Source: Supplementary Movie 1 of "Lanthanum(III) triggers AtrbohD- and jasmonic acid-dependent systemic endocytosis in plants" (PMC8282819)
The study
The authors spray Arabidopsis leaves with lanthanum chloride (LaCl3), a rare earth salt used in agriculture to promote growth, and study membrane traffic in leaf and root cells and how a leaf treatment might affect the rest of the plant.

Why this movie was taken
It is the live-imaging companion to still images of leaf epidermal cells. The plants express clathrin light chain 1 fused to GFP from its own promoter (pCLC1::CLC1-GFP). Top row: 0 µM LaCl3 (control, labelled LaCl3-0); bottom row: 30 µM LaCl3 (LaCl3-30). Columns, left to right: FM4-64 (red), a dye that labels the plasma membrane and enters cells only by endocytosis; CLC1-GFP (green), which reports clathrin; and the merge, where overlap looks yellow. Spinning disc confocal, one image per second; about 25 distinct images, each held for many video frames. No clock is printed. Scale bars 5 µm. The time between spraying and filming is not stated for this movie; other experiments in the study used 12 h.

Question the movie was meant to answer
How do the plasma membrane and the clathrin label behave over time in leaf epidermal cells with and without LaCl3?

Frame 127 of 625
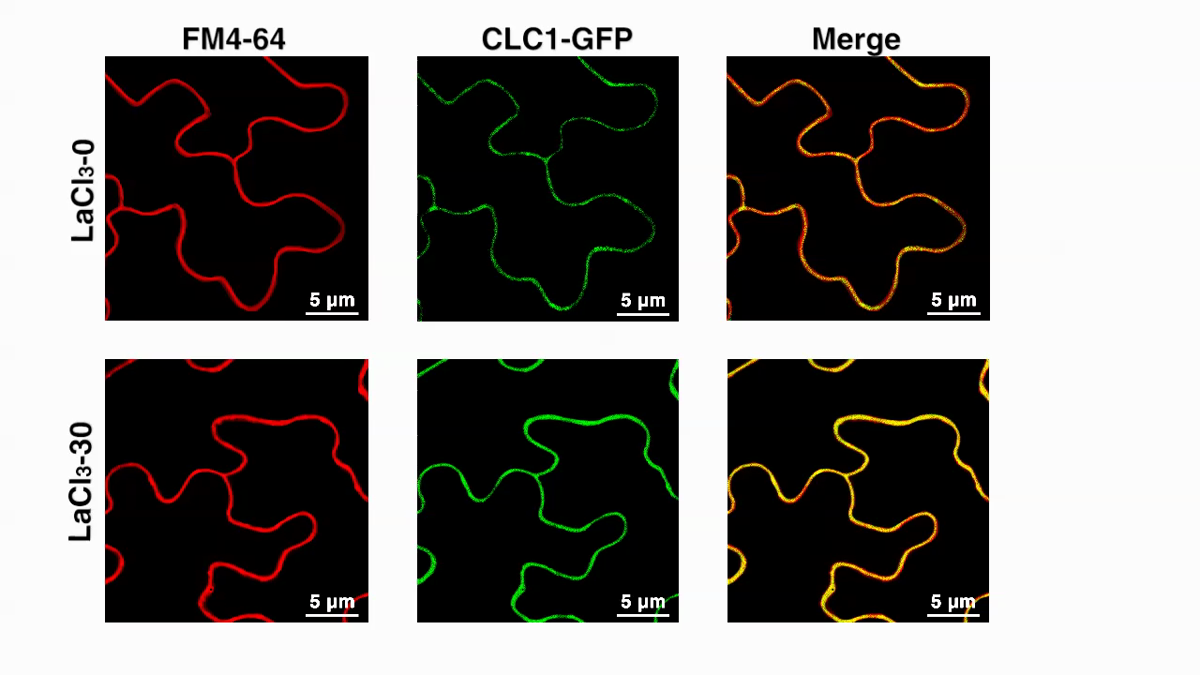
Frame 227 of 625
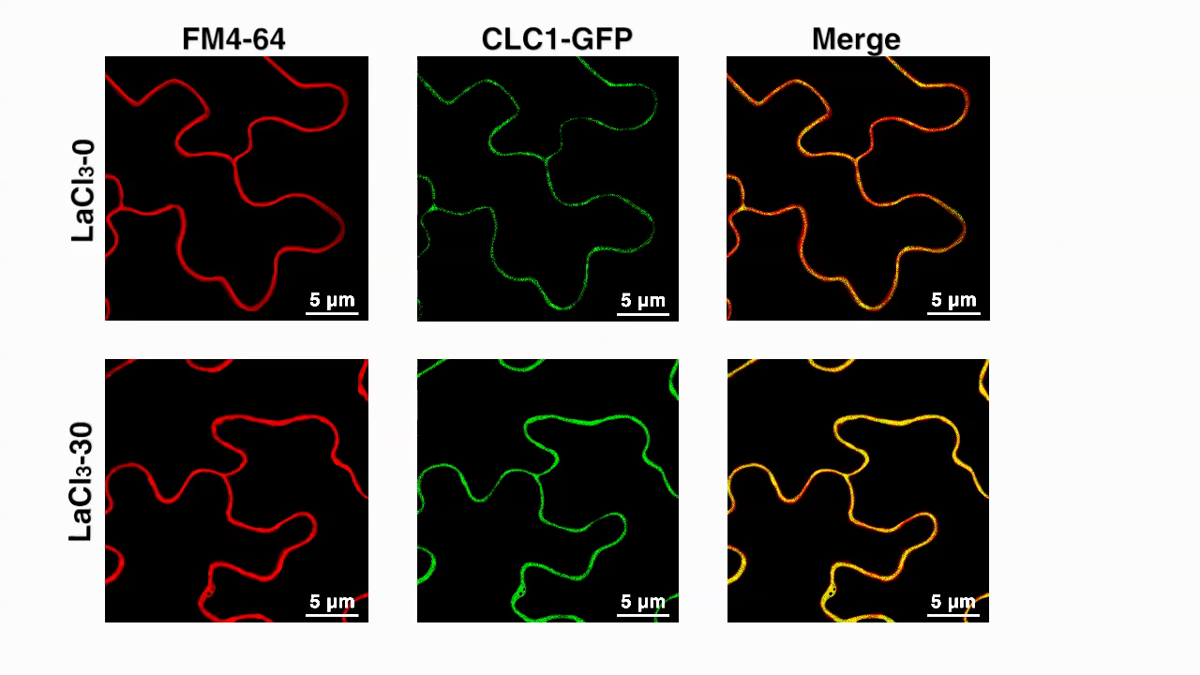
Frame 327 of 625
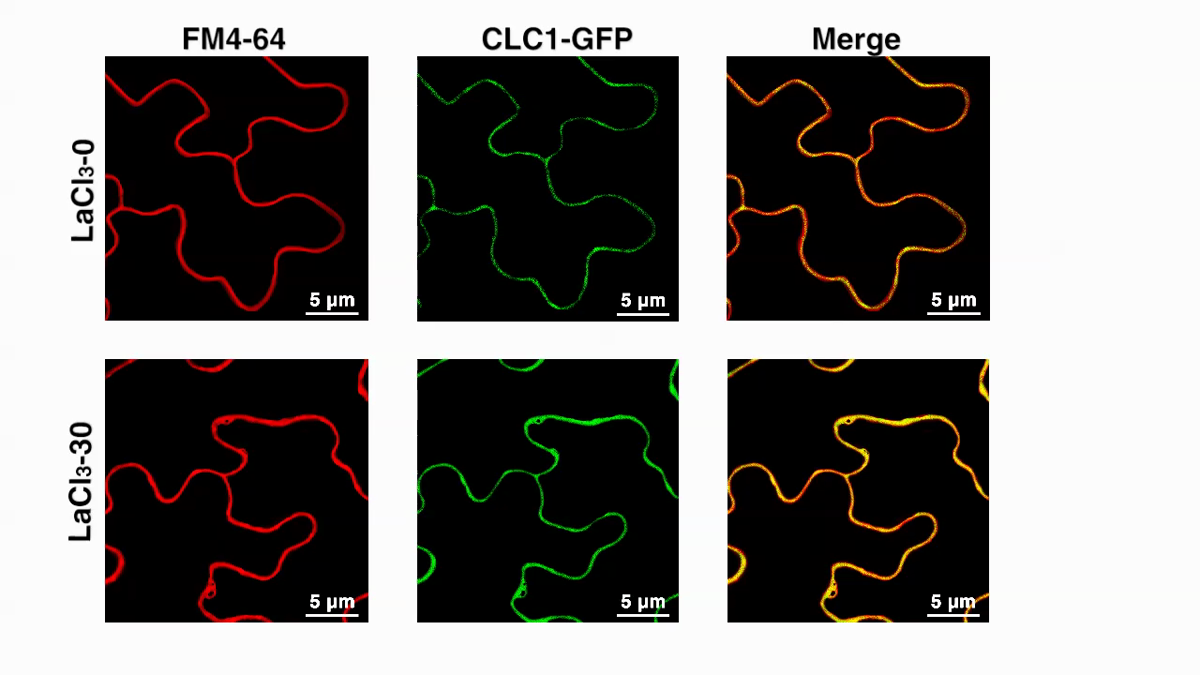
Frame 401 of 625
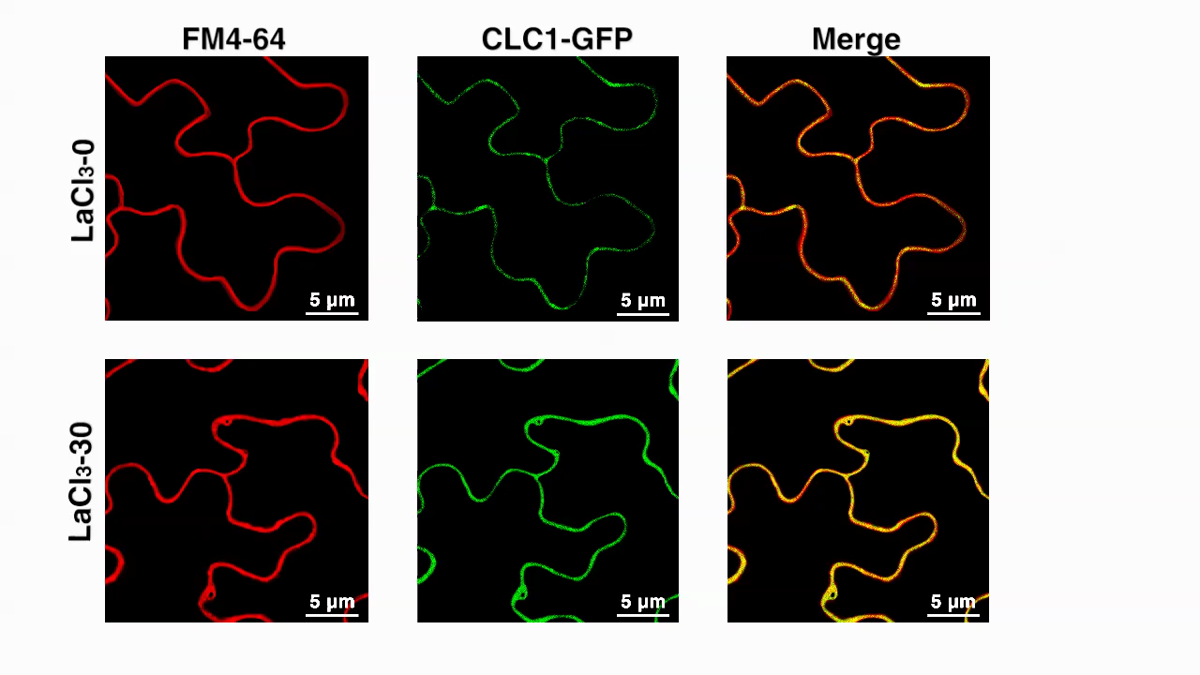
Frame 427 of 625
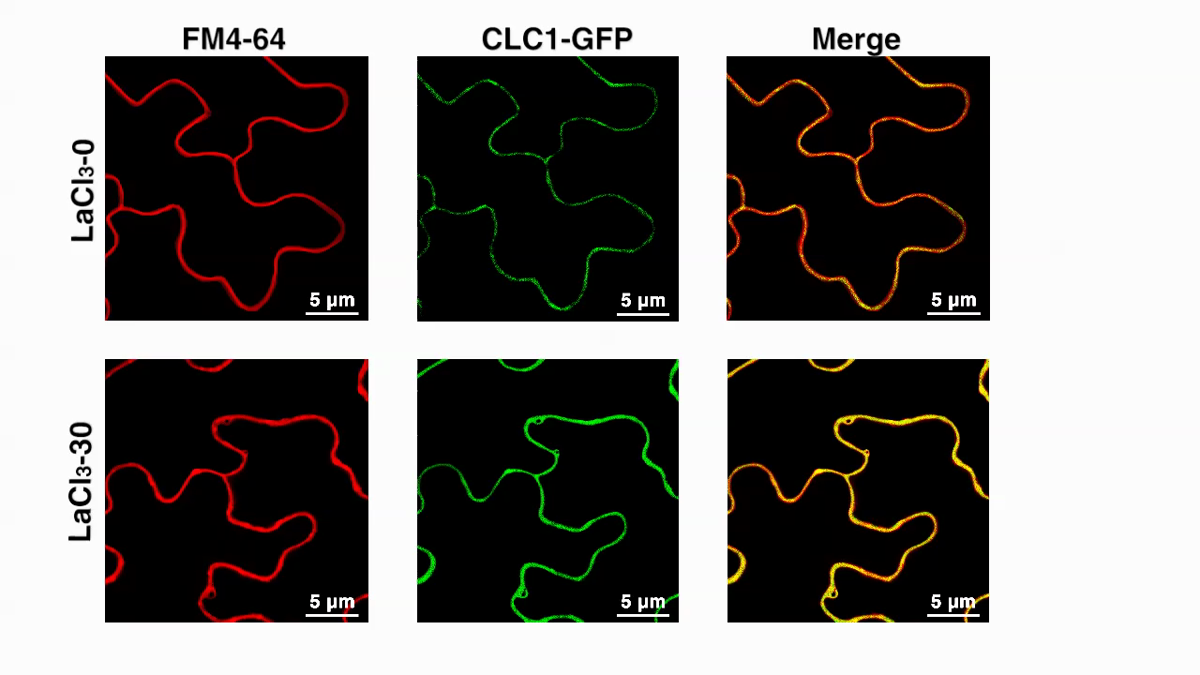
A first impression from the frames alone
Treated pavement cell builds half- to one-micrometre ring structures that stay attached to the cell wall side and remodel within seconds. Both FM4-64 and CLC1-GFP outline dark-centred rings that are held at fixed wall sites for many seconds, change between one and two compartments, and never visibly detach. Measured Arabidopsis clathrin-coated structures are far smaller, so single vesicles do not explain them. Candidates are plasma membrane infoldings or paramural pockets, enlarged TGN or endosomal compartments docked at the cortex, or clathrin-bearing cytoplasm wrapped around an unlabelled organelle such as a mitochondrion, which is about the right size. If they are real infoldings, the treatment could be associated with bulk membrane remodelling that differs from ordinary coated-vesicle uptake. The control shows none, but there is only one field per condition.

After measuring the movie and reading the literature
Clathrin-lined rings grow on lanthanum-treated leaf cell edges
In the one lanthanum-treated leaf field filmed, rings marked by a membrane dye and by clathrin form at three places on the cell edge and no separate ring is seen in any of 25 images; the paper already reports such rings as vesicles, and whether they are open pockets, docked compartments or vesicles is untested.

What cannot be tested comes first. No marker, washout, quenching or z-stack exists for this file, so whether the rings are open pockets, docked compartments or vesicles is inference. There is one treated and one control field, so the movie alone cannot show that lanthanum causes them.

What is seen is solid for two rings. On the lower lobe a bump appears, then a dark hole outlined by membrane dye and clathrin, found in 18 of 25 red and 17 of 25 green images. At the upper-lobe tip a second ring appears and lasts to the end (12 and 13 of 25). A neck site is weaker (5 and 7 of 25). Rims coincide once the panel offset, equal in the control, is allowed for. The control has no hole above one pixel in 25 red and 25 green images, though pasted rings are found 198 of 208 times.

Part of the first description is weaker. The change between one and two compartments is visible by eye, but both colours detect two in only 2 of 25 images, and one-pixel holes also occur in control green, in 12 of 25 images at the low threshold. The lower ring is not fixed: it slides about 0.6 um.

No free ring appears in any of 25 images in either colour, while pasted free rings are found 125 of 125 times. Yet in the last second the lower ring vanishes and its extra green signal goes, with nothing free in view. Release out of plane, collapse or local focal change all fit.

At 0.8-0.9 um by the printed bar, the rings exceed Arabidopsis coated structures of 60-85 nm and the paper's EM means of 150-190 nm. I favour attached or docked compartments, at about one half. Against me, the paper's stills contain free rings, and impairing clathrin nearly abolishes rings, as does TyrA23; these support the authors' endocytic reading, which I raised to one quarter. They also count against a passing organelle. flg22 gives mostly filled dots instead.

Most of this is already in the source paper: circle-like structures, double label, dose, control, and a remark that some exceed 200 nm, with fusion or resolution offered. What remains is narrow: in this single clip the pinching off described in text and legend is not visible. Fungal work gives the same caution about attached membrane invaginations mistaken for vesicles, and cerium gave similar leaf vesicles earlier. Interest is modest.

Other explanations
1. Authors: clathrin-mediated vesicles that bud, pinch off and may fuse. ~0.25. For: clathrin-interference lines and TyrA23 nearly abolish rings; free rings in stills; two compartments then one at A; A vanishes in the last second, which fits release out of plane. Against: 0/25 images show a free ring; size; collapse or a focal change fits equally.
2. Labelled cortical cytoplasm around an unlabelled organelle. ~0.2. For: about mitochondrion size (established knowledge); sliding and 1-s shape changes; a chloroplast lies at the wall in one EM panel. Against: absent or nearly so in the paper's untreated, NaCl, TyrA23 and clathrin-impaired leaves, which also have organelles; FM4-64 marks membrane.
3. Drift, focus, compression or processing. ~0.05 for rings A and B. Against: both channels, pasted-ring test, drift <=0.3 px. For: 1-px green holes occur in control too, so neck and second-compartment detail may be partly noise.
4. Printed scale wrong (modifier, not exclusive). Objective text '1003' NA1.49, presumably 100x; a 16-um camera pixel is recalled, not checked. The noise test was not decisive.

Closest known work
Nearest: PMC8282819 (source, opened): same rings, labels, dose and control; it reads them as vesicles pinching off. Left as new: only the measured lack of a visible free ring in this clip, and the resulting caution.
PMC6391350 (opened): Ce(III) 30/80 uM, Arabidopsis leaf FM4-64 vesicles near the PM at 12 h, none in control; reported <250 nm, no clathrin label.
PMC9781077 (opened): fungal PM macroinvaginations labelled by an FM4-64 analogue mimic endocytic vesicles; same caution, different kingdom, no clathrin or lanthanum.
PMC8211606 (opened): Chara charasomes, immobile FM4-64-labelled PM convolutions.
PMC7012609 (opened): Arabidopsis clathrin-coated structure sizes.
PMC6047128 (search result only): plant multivesicular and paramural bodies.

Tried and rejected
Splice or repeats: image changes are regular; in treated red, best matches are near neighbours. Drift. Detector blindness: pasted rings found 198/208 on control walls and 125/125 at each brightness as free rings. First free-object count was contaminated by edge fragments and bar text; replaced by a check. Whole-field focus for the loss of ring A: the tip ring persists, but local tilt or leaving the plane is not excluded. Camera-pixel test not decisive. Ring-shape differences between colours not read, because red detail is reduced.

